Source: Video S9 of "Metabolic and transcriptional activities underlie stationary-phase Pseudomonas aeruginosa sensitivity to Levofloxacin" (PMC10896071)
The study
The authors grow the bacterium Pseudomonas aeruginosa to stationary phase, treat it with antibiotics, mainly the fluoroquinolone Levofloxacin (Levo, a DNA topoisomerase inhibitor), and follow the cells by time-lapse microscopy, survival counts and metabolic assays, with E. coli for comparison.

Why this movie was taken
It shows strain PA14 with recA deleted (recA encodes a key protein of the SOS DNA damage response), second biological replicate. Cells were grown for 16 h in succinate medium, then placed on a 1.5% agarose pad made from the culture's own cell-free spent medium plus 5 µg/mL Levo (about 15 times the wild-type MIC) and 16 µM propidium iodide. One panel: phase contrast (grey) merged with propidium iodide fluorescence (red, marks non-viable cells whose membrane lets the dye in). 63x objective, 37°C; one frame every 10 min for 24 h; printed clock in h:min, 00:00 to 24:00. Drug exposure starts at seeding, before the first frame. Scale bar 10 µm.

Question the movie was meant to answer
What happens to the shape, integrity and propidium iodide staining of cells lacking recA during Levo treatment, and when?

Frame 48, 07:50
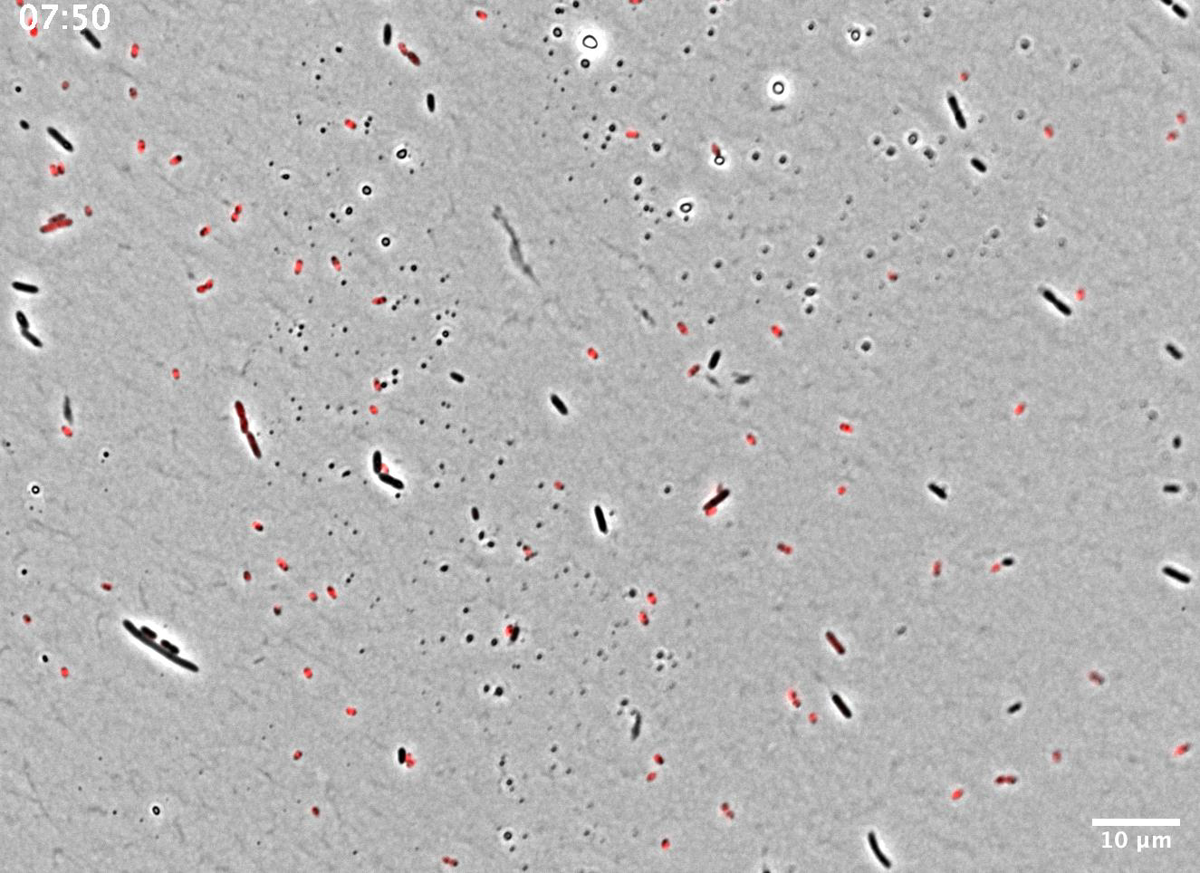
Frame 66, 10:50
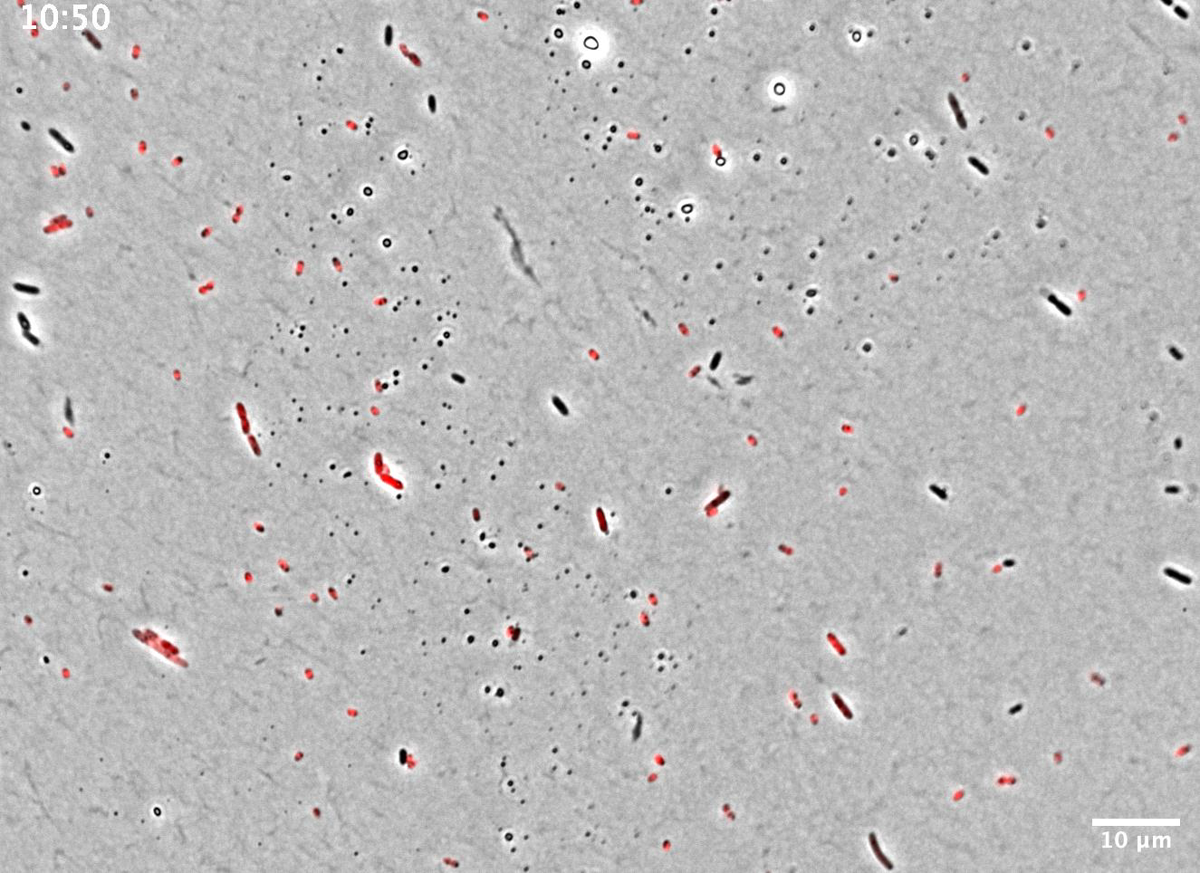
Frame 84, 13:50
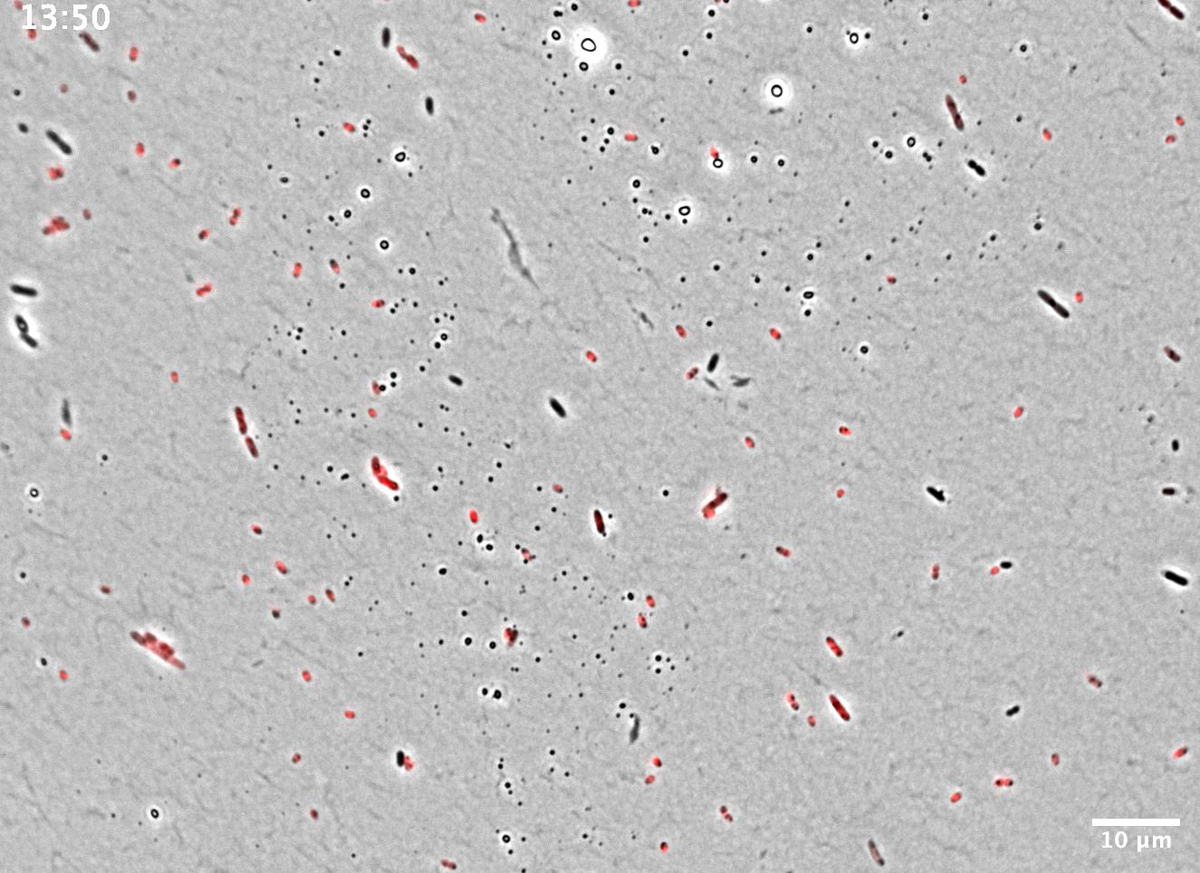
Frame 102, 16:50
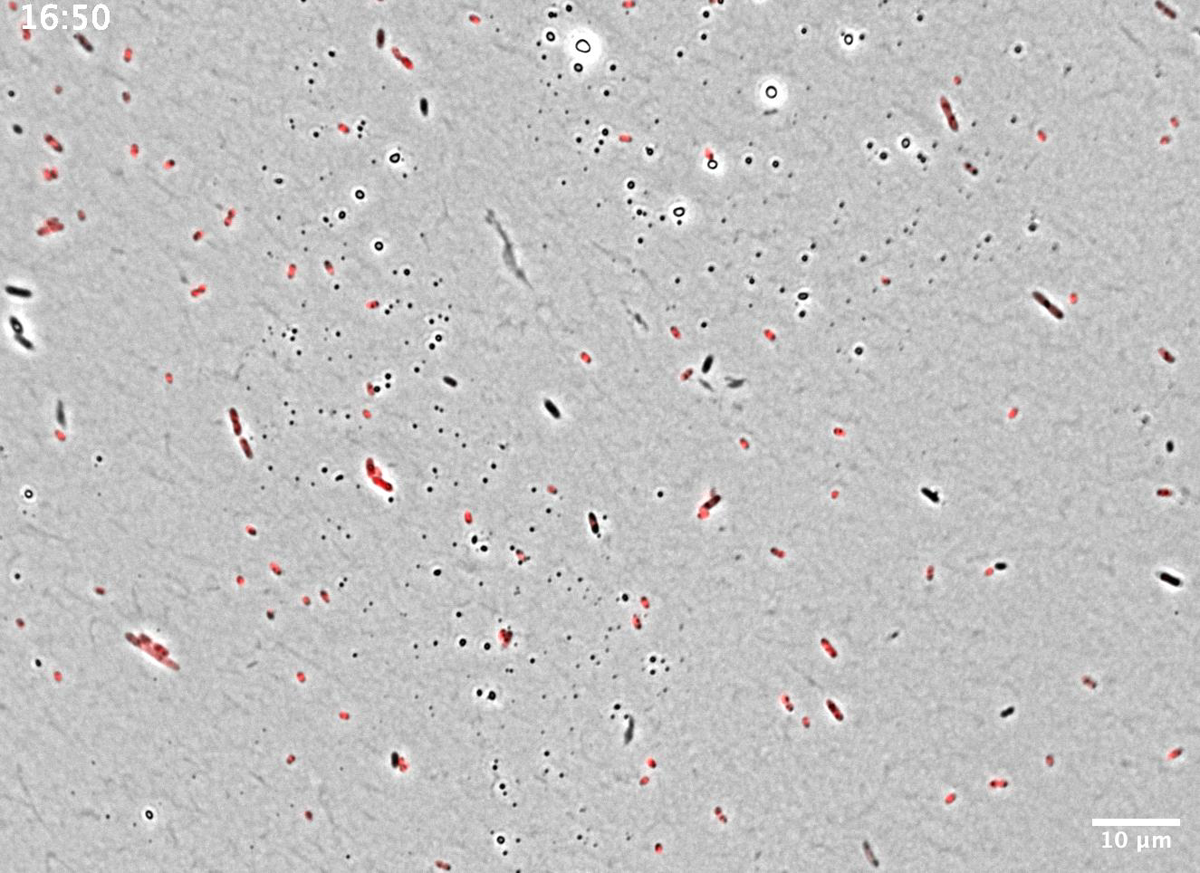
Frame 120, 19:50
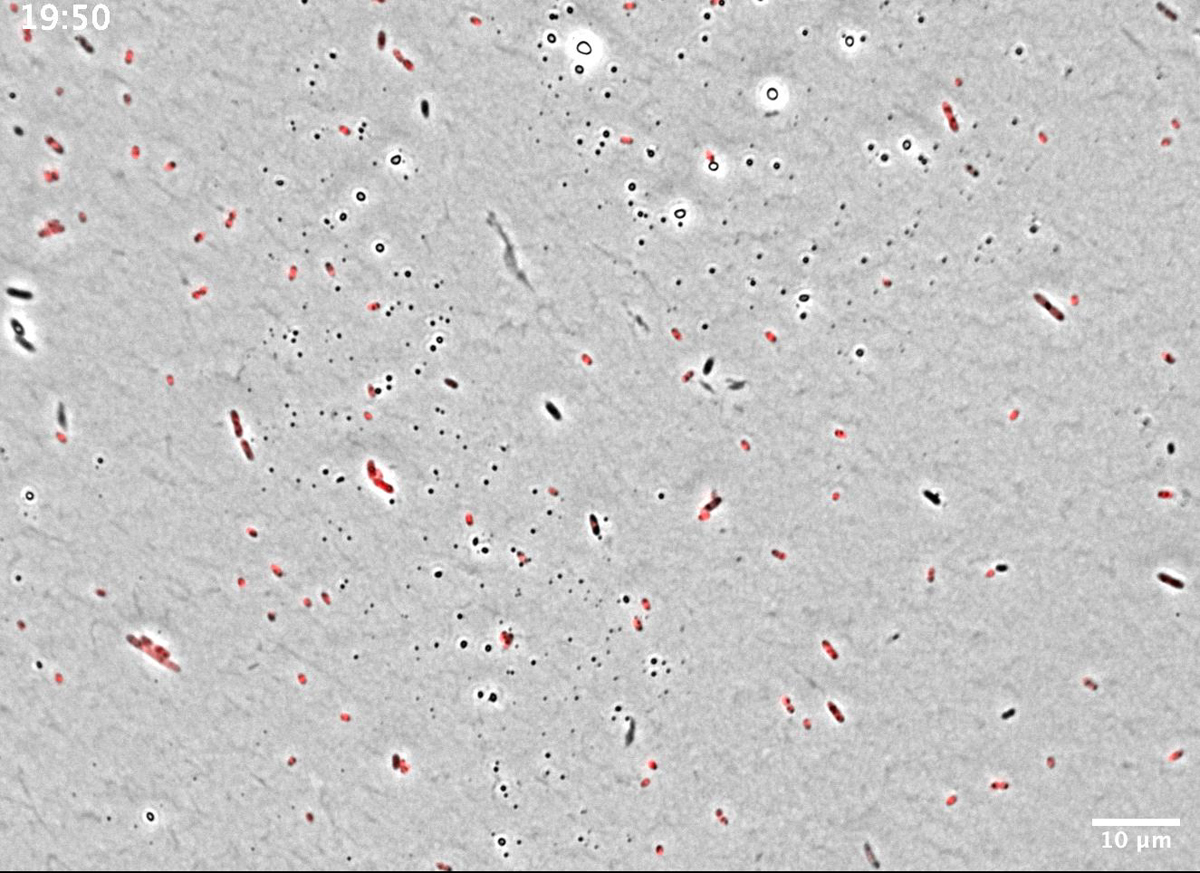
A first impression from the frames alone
Dense cytoplasm withdraws from a pole for hours, then refills the cell outline within one 10-min frame, before propidium iodide enters. Frames and notes: dense bodies shrink inside the old outline (4.7 to 3.2 µm, about 3.0 to 2.4 µm, 3.3 to 2.7 µm), then jump back (to 4.6, 3.0 and 3.3 µm) and pale while nearly dye-free. Clear dye follows some 20 min to over 2 h later, so the refill seems to predict permeabilisation. Known: fluoroquinolones can condense E. coli cytoplasm through membrane damage. Inference: slow solute loss causes plasmolysis-like retraction, then the inner membrane fails and cytoplasm spreads while the outer envelope still limits dye. This gives an early, unlabelled marker of commitment to death that could be misread as growth.

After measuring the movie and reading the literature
Drug-treated bacteria shrink inside, then abruptly refill, dying
In some Pseudomonas cells dying on levofloxacin (6 of 40 tracked objects in this movie), the dense cell contents pull away from part of the cell envelope over about one to nine hours and then, within one 10-minute frame, fill the old outline again and turn paler, usually before a dye for dead cells can be detected.

What could not be tested comes first: there is no drug-free movie, no membrane marker and no faster imaging, so neither drug dependence nor mechanism is shown.

The event itself is real. In 6 of 40 tracked objects, dense cytoplasm withdraws inside a pale, static outline and returns within one 10-minute frame (plus images 7-10, 17, 18). The upper-right rod shortens from 4.8 to 3.0 um over more than nine hours, then measures 4.4 um at frame 77 and is paler. The others refill at frames 48, 54, 58, 88 and 105. Because each jumps at its own time with surroundings unchanged, focus, drift and display scaling do not explain it.

The dye claim holds only in part. Refill precedes faint propidium iodide in 4 of 6 cells, and clear signal in 5 of 6 (20 to 150 minutes). In the right-edge rod and the x839 y705 rod faint dye begins first. All six later stain, but other cells stain without an accepted withdrawal, and one uninspected detector hit never stains. Refill is therefore a step seen in some dying cells, not a general predictor.

The same sequence was seen in 3 clear cells of 34 objects in PA14 recA replicate 1, 3 of 34 in PAO1 recA replicate 1, and 2 of 60 in wild-type PA14 replicate 2; in these eight dye followed the refill. It does not need loss of RecA. E. coli replicate 2, whose cells do not elongate, gave 0 of 33. Wild-type PAO1 was viewed but not scanned.

The best reading is two-step envelope failure: condensation pulls the inner membrane from the wall, then the inner barrier fails and cytoplasm spreads within the remaining envelope, which delays the dye. This is inference. A brief return of turgor remains possible, though the cells pale and do not regrow.

The nearest paper opened, PMC8055701, shows with fluorescent markers that ciprofloxacin-treated E. coli condense by inner-membrane retraction, but in about a minute, with dye rising during condensation and re-darkening only after imposed shock. What remains new is slow withdrawal and a spontaneous one-frame refill, mostly ahead of dye, in P. aeruginosa. Figs 2 and 3, the text passages and the supplement passages read in the source do not mention it; its scoring used six time points and intact/lysed/dye categories. Practically, some cells scored intact and dye-negative may already have begun this terminal sequence.

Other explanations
(a) Brief recovery of turgor by an intact inner membrane, then death: about 20%. For: hypo-osmotic shock briefly re-darkened about 10% of condensed ciprofloxacin-treated E. coli. Against: no shock was given, the body pales and does not retract again or regrow. Only a membrane or potential marker could separate this.
(b) Drug-independent death of starved cells on spent-medium pads: not excluded, about 20% as trigger (compatible with either mechanism); no drug-free movie.
(c) Pad osmotic drift: under 5%; neighbours refill hours apart.
(d) Focus, drift, display scaling or splice: under 2%; events asynchronous, nearby debris unchanged.
(e) Ghost is a lysed sister cell: under 5% for pole cases; the ghost becomes phase-dark again in one frame.
(f) recA-specific: rejected, 2 cells in wild-type PA14.

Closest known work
PMC8055701 (Wong et al. 2021; opened, passages read) is nearest. Same: fluoroquinolone, darker shrunken cytoplasm beside pale regions, inner membrane retracted, irreversible stop of filamentation. Different: E. coli; condensation in about 1 min; lysis as cytoplasm becoming wholly phase-light; SYTOX Blue rising during condensation (as in our 2 of 6 early-PI cells); re-darkening only briefly after imposed hypo-osmotic shock. What is left as new: slow withdrawal, spontaneous one-frame refill, and dye mostly after it, in P. aeruginosa.
PMC10896071 (source; opened, passages): event not mentioned there.
PMC6004271 and PMC12578643: search abstracts only, other drugs. Checks gave nothing closer; those queries did not retrieve single-cell antimicrobial-peptide studies, which may hold a similar sequence.

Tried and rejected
'Refill always before PI': fails in 2 of 6. 'Refill predicts PI': not specific (F, K, R stain without it). recA-specific: fails on wild-type PA14. Mass conservation: dropped, clipping. Detector precision is low: 8 of 15 hits here not accepted (already red, touching or two-body cells, a black border, the unresolved x29 y326); in other movies many hits are ambiguous, flicker, duplicates or real growth. First crop of the lower-left rod was misplaced, redone. Some per-frame values were cut off in a check, so M rests on sparse values and images.

